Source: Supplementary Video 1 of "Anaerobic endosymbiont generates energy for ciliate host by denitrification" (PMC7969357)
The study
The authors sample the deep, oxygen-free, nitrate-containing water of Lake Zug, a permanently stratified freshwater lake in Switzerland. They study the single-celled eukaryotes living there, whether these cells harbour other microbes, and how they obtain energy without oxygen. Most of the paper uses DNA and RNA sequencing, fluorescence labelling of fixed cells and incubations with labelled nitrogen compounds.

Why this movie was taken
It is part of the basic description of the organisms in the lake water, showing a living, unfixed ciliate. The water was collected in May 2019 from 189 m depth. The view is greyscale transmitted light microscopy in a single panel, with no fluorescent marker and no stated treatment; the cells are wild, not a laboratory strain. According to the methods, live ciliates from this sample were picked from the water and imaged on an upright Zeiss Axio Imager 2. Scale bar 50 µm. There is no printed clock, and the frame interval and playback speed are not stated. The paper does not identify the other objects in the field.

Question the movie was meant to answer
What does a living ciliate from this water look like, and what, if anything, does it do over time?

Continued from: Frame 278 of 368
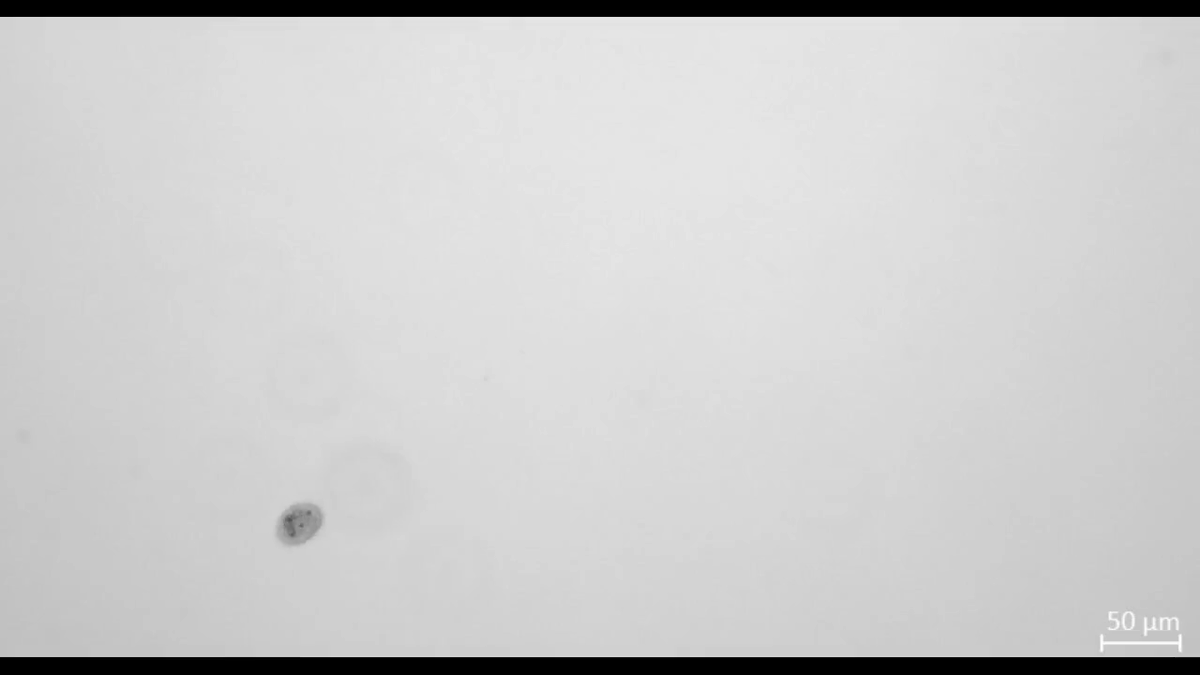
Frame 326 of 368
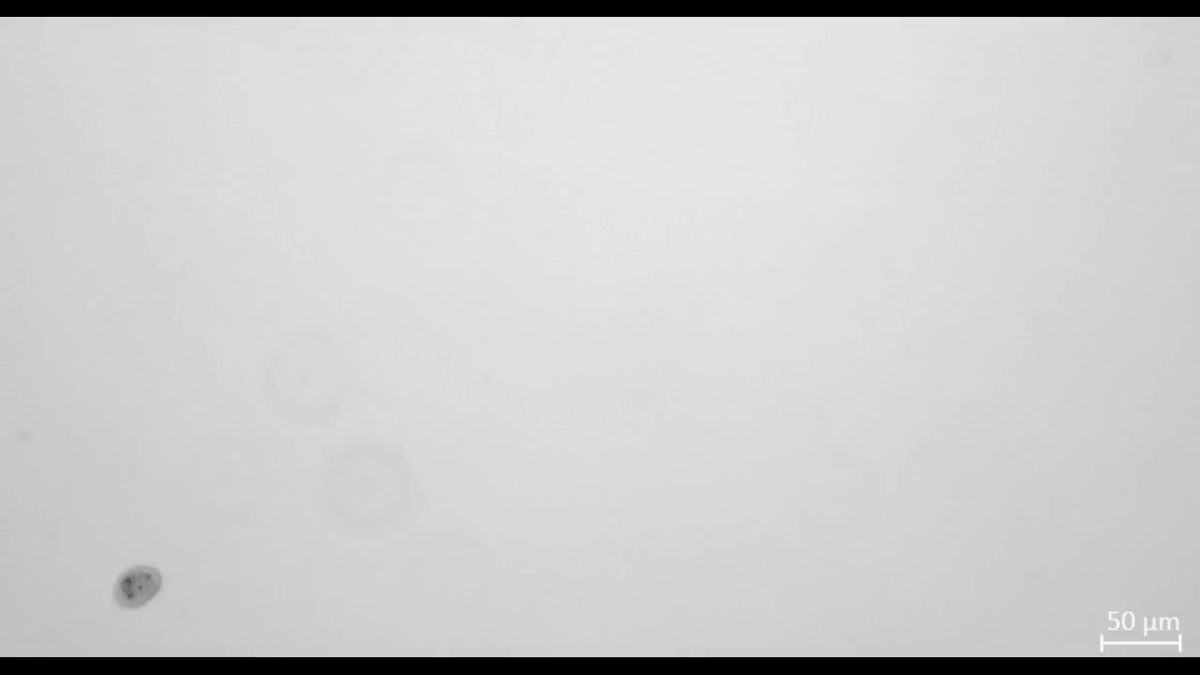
The ciliate candidate still rolls and swings as it swims, but its roll has now clearly slowed. On the 38-frame rhythm, the U-shaped group of inclusions should have returned near frame 293. At 294 the cell shows a clump instead, and the U appears with a level heading at about 302. The upright row with separate spots seen at 278 returns at 326, so one turn takes roughly 46–48 frames, continuing the lag that began just before 278.

The path adds about 115 µm, making roughly 860 µm since frame 5. Sideways drift nearly stops around frames 294–308 and strengthens again as the body tilts, while speed along the path stays near 2.3 µm per frame.

Roll and advance are now both about a fifth below their early rates, so each turn again carries the cell about 105–110 µm, as it did at first. In another ciliate, Tetrahymena, the advance per turn likewise stays much the same when swimming speed differs (PMC8531007). A general slowing of ciliary beating would fit, and so would extra drag near the glass; an uneven frame interval could also mimic it. No stop or reversal is visible.

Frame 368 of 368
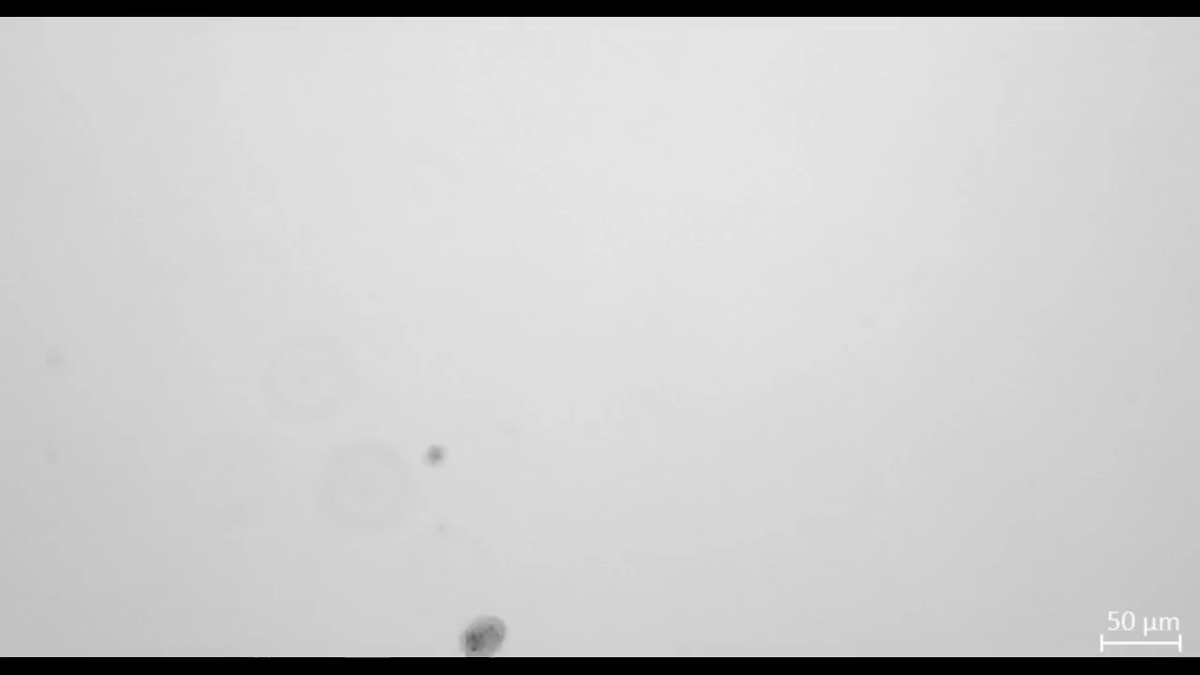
The ciliate candidate finishes the movie still swimming in its wobbling, probably helical path, and its slower roll persists. The inclusions at frames 340, 354 and 360 repeat those at about 292, 307 and 312, so a turn still takes about 47–48 frames against 38 early on. The slowing is therefore not one late turn but lasts through all the later rolling that can be followed. The cell levels with almost no sideways drift around frames 342–352, then tilts again and drifts roughly 15–20 µm by frame 368, moving with its lower leading end until the edge of the view cuts it off.

When the view moves again, from about frame 359, the faint specks move with a newly arrived dark particle, so they lie in the sample. This largely settles my doubt at frame 139: the view really was still while the cell swam. Against them the cell still gains about 2.3 µm per frame, reaching roughly 960 µm, or about thirty body lengths, since frame 5.

It swims without visible stops, reversals, shape change or division, which fits sustained ciliary beating and therefore continuous ATP use. Cilia, symbionts and the energy source remain unresolved here.

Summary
The system is a single free-swimming cell, very probably the ciliate, from oxygen-free lake water. Oblique ciliary beating under a stiff cortex probably pushes and rolls it together. No ciliate is recognisable at frame 1. By frame 5 an oval cell, about 32 by 24 µm and holding dark inclusions, is in view. Through frame 41 it advances about 3 µm per frame relative to its surroundings, and keeps moving when the view nearly stops (frames 25–33 and 38–41). Its heading swings to one side up to frame 25 and to the other by frame 46, and its sideways drift follows. From the first frames it is visible, its inclusion pattern returns about every 38 frames and appears as a near mirror image half a turn between, indicating rolling along a probably helical path. Advance eases to about 2.3–2.4 µm per frame after frame 186, and roll slows from about frame 240 to some 46–48 frames per turn, which lasts to the end. By frame 368 it has covered roughly 960 µm, about thirty body lengths, without visible stopping, reversal, shape change or division. Such swimming needs continuing ATP, whose source is not shown.

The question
The movie answers this partly. It clearly shows a small oval cell with a smooth, constant outline and dark inclusions, usually densest toward its leading end (frames 19, 37, 139). It also clearly shows persistent movement: the cell travels on while the view is nearly still (frames 25–41 and 93–354), and the end of the movie confirms that the faint specks belong to the sample. Rolling is strongly supported by recurring patterns (frames 101, 139, 178, 217, 255, 302, 349) and by the mirror images between them; the helix is well supported, because heading and body tilt swing together, but inferred from a flat projection. Cilia, mouth and nuclei are unresolved, so calling it a ciliate relies on the background. True speed is unknown without a frame interval. Symbionts and respiration cannot be judged.

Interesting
First, the inclusions stay grouped toward the leading end and return to the same arrangement each turn. They may be anchored organelles, storage bodies or slowly moving food vacuoles. In anaerobic plagiopylid ciliates from this lake, denitrifying symbionts are spread through the cell, often near its edge, or form aggregates nearer the centre (PMC13037464), so a cluster at the leading end is not obviously a symbiont pattern, and this cell's identity is not shown. I am fairly sure the inclusions stay in place, but not what they are. High-resolution imaging with DNA, rRNA-probe and acid-vacuole stains could tell.

Second, the cell advances about 95–115 µm, roughly three body lengths, per roll, a ratio independent of frame rate. Tetrahymena has a similar pitch, about 130 µm, that barely depends on speed (PMC8531007). The ratio could reflect the angle of ciliary beating. I am moderately sure; three-dimensional tracking with high-speed imaging of cilia would test it.

Third, advance and roll both end about a fifth below their early rates, without any visible avoiding reaction. Advance falls first, by frames 177–215 while a turn still takes 38 frames, and roll follows from about frame 240. Drag near the glass, or stress from light, warming or oxygen, could explain this, and so in part could an uneven frame interval; another movie of this study shows ciliate tracks gathering toward the anoxic end of an oxygen gradient, so oxygen is a reasonable suspect. I am fairly sure of the slowing per frame but unsure of its cause, with one cell and no control. Timed tracking of many cells in sealed anoxic chambers, with oxygen, nitrate and temperature varied, would separate these.

